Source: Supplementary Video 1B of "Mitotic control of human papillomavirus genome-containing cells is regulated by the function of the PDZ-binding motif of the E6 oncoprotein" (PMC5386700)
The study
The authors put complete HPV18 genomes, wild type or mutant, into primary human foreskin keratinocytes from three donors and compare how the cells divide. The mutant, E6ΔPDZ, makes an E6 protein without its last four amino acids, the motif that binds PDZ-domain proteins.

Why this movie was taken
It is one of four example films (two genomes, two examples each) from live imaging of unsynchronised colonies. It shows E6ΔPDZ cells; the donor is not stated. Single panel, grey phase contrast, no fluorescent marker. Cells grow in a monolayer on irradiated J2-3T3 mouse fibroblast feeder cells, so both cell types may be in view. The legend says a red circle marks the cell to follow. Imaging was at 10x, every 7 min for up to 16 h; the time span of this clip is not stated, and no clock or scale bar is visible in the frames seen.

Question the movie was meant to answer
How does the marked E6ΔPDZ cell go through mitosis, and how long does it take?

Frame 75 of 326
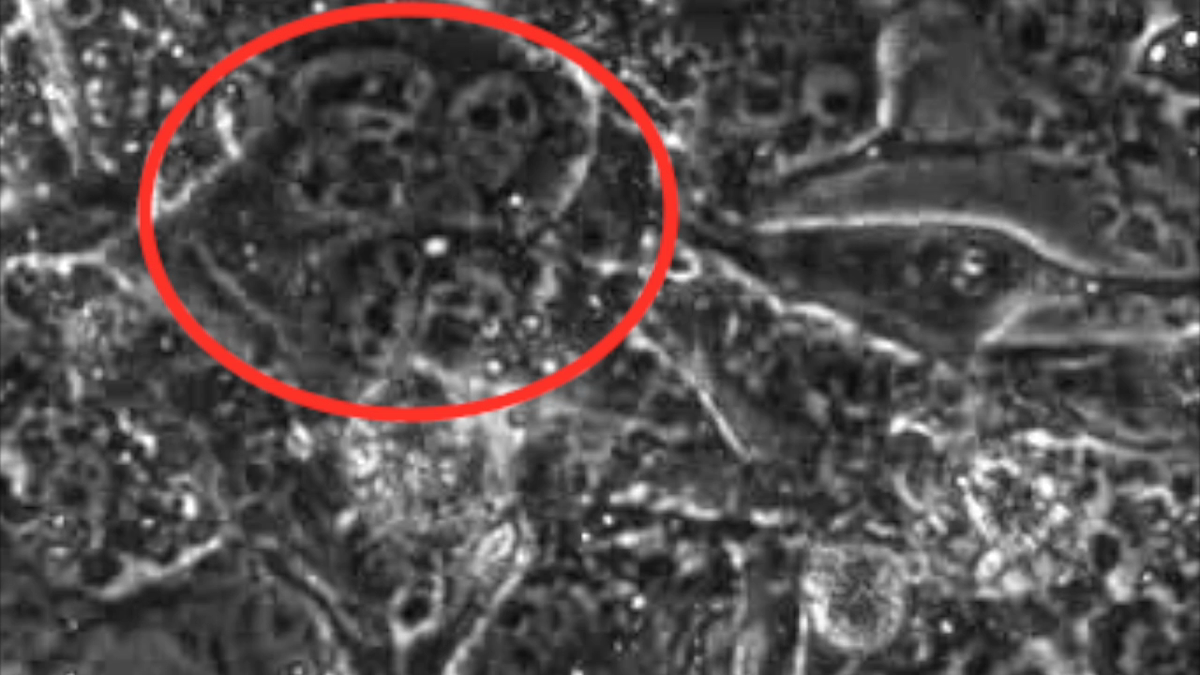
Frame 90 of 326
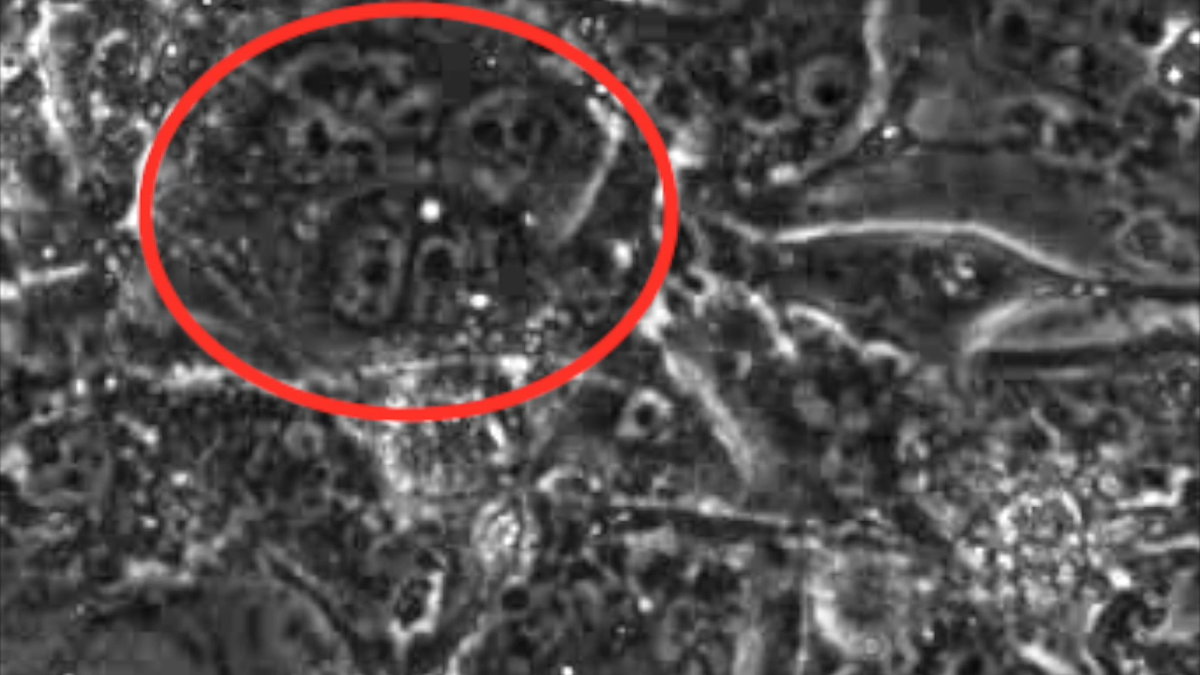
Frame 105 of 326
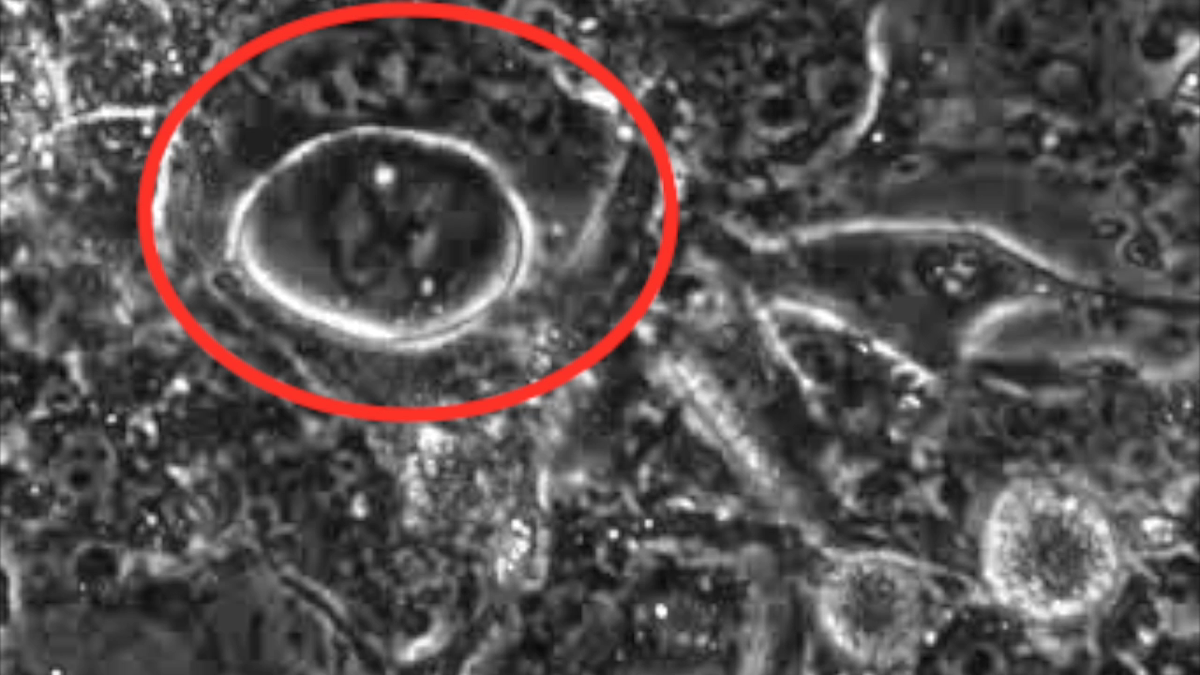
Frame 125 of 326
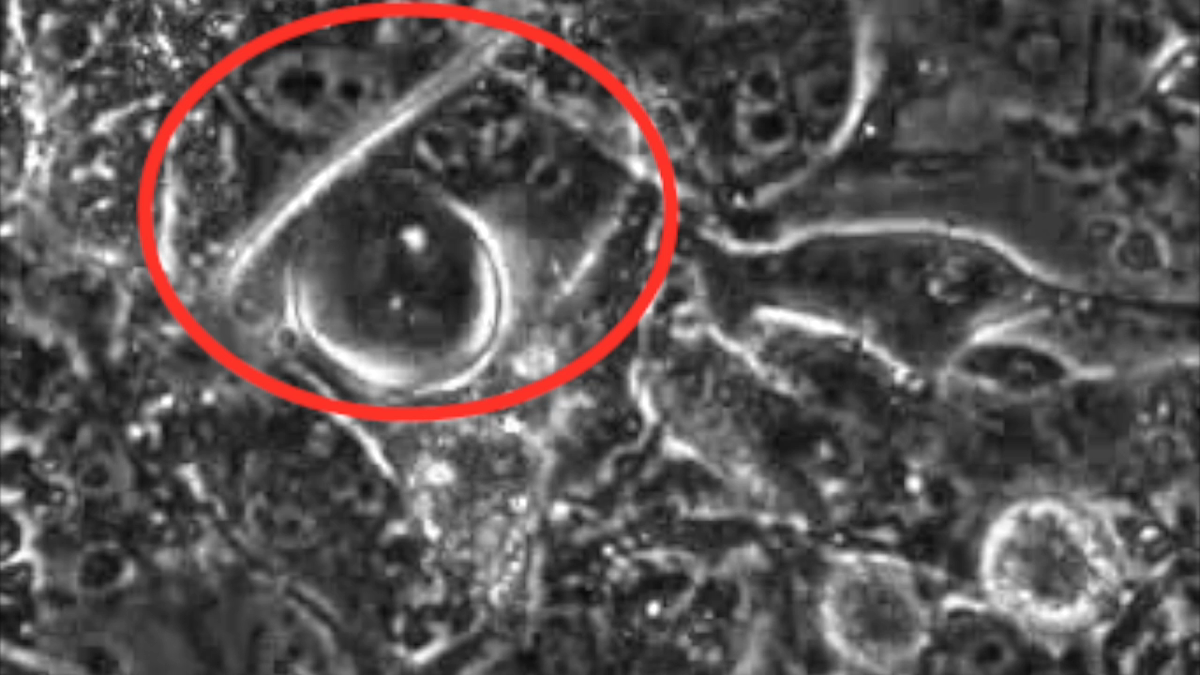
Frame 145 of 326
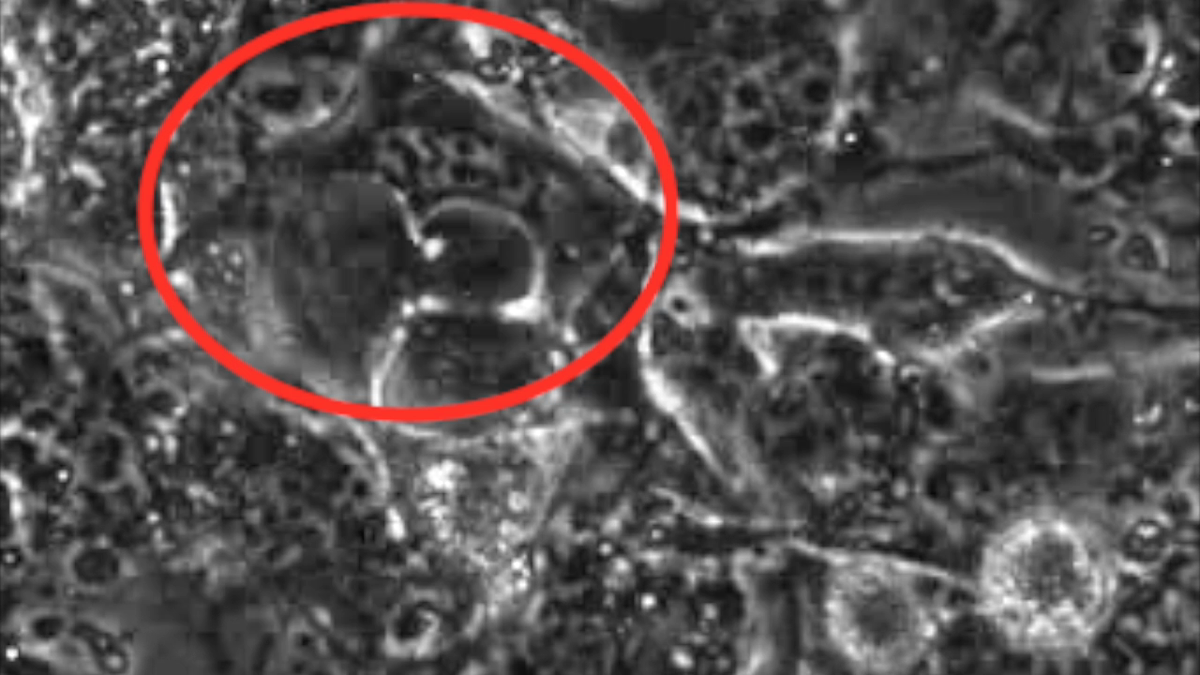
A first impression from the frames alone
A cell with two nuclei rounds as one unit, shows a three-armed interior and cleaves toward three lobes. Frames: two mirror-image nuclei (90-93) lose their outlines together inside one rim (103-105). Dark arms separate three pale zones (about 112), and the cell is cut into lower, right and left lobes (140-149). Inference: extra centrosomes inherited from an earlier failed division or a fusion probably built a tripolar spindle. Chromosomes and poles are unlabelled, and the left-right furrow is incomplete.

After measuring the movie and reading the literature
A two-nucleus virus-carrying cell splits three ways
One skin cell carrying a mutant HPV18 genome appears to start with two nuclei, rounds up as a single cell and is pinched into three lobes; the paper prints this very division as its multipolar example, and two-nucleus cells dividing in three are already described.

No test of spindle poles, chromosomes or cell history can be run on this unlabelled film, so the cause of the event stays untested. What can be checked is the shape of one division in one human keratinocyte carrying the HPV18 E6ΔPDZ genome, and that description holds.

The file repeats each real image five times, and the paper's clock puts them about 7 min apart. Just before rounding, two nuclei with separate rims lie side by side. The gap between them is dark (about 30 grey levels at frames 82-92), whereas borders between sister cells later in the film are bright (about 139-177). This alone is weak: flat borders can be invisible here, and a bright streak lies near the pair at 73-77. The stronger point is that one smooth rim then encloses both. Debris hides the pair earlier, so how the cell became binucleate is not recorded.

Inside the rounded cell a dark Y appears, clearest in the printed figure. My angular profile gave three to five minima, so three arms is a judgement by eye. Furrows then outline left, right and lower lobes. The left-right furrow still has a gap at frame 157, and the lower lobe's nucleus is never resolved. A neighbour in the same circle later cleaves in two (frame 197), so the optics do not turn every division into three.

The best reading is tripolar division of a binucleate, presumably tetraploid cell. Inherited extra centrosomes are the usual reason, but that is inference. The paper finds more than two centrosomes about as often in mutant as in wild-type rafts, which argues against a mutant-specific centrosome cause.

None of four other films shows a clear three-way split. A multinucleate wild-type cell also rounds as one unit but ends in two visible lobes, which counts against a simple link between nuclei and lobes. The normal controls are bipolar.

The event is not new. Figure 2B prints this very cell, from two nuclei to three lobes, and calls it multipolar; Figure 3B shows stained tripolar spindles. The passages I read do not say that the cell began with two nuclei. Outside this paper, a binucleate bronchial cell has been filmed dividing in three, and loss of p53 function raises multipolar mitosis in binucleate keratinocytes. The mutant E6 still degrades p53, the paper says.

What remains is a modest question: how many of these multipolar divisions begin in binucleate cells? One cell cannot answer it; scoring nucleus number at entry in the existing recordings could.

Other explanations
1. Two adjacent mononucleate cells, one or both dividing. FOR: flat borders can be invisible here (the border with the upper neighbour only brightens at 101); streak at 73-77. AGAINST: one smooth rim encloses both outlines. About 0.08.
2. One deeply lobed nucleus. FOR: misshapen nuclei are common in the field and the paper. AGAINST: separate rims with a dark gap at 82-92. About 0.07.
3. Bipolar mitosis with a bleb or oblique view giving a false third lobe. FOR: no lower-lobe nucleus resolved, its border fades, arm count unstable. AGAINST: Y-like interior before furrowing, and furrows meeting near one point. About 0.12.
4. Tripolar, but poles produced in this mitosis (pole fragmentation, acentriolar poles) rather than inherited. FOR: virus proteins disturb spindles; more than 2 centrosomes is no commoner in mutant than wild-type rafts (14.73% vs 17.24%). AGAINST: binucleation alone predicts extra centrosomes. About 0.25, untested.
5. Compression or display artefact. AGAINST: same shapes in the sharper printed figure. Below 0.02.

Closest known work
PMC5386700 (source, opened): same cell, called multipolar; the binucleate start is pictured but not named.
PMC3208627 (opened in passages): nearest outside paper. Live imaging of cytochalasin-made binucleate cells including N/TERT-1 human keratinocytes; most enter mitosis, and loss of p53 function raises multipolar mitosis 2-33-fold across N/TERT1, 3T3 and MEFs. Same: binucleate keratinocytes, multipolar outcome. Differs: drug-made binucleates, no HPV genome.
PMC5355243 (opened in passages): a binucleate bronchial epithelial cell filmed going tripolar into three daughters; incomplete multipolar mitosis listed as a source of binucleate cells. Differs: asbestos, other cell types.
PMC6721694 (listing only, a check, not opened): heat-made polyploid cancer cells with multipolar divisions.
Left as new: only the wording that this one HPV18 E6ΔPDZ cell was binucleate at entry.

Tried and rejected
Angular profile to count dark arms: 3 to 5 minima, not used as proof. Flood-fill area of the rounded cell: leaked in 2 of 4 images. First bright-dot tracker jumped to a feeder cell; discarded and redone. Possible merging of the left daughter with the upper neighbour at 167-197: overlap cannot be separated from fusion, not claimed. The paper's '1 h 45 min' runs to an image in which the neighbour is already rounding, so it is not used as evidence of long arrest; rim to first furrow is about 49 min by the figure's clock. Five searches found no HPV-specific binucleate-to-tripolar paper beyond the source; that is a limited search, not proof of absence.

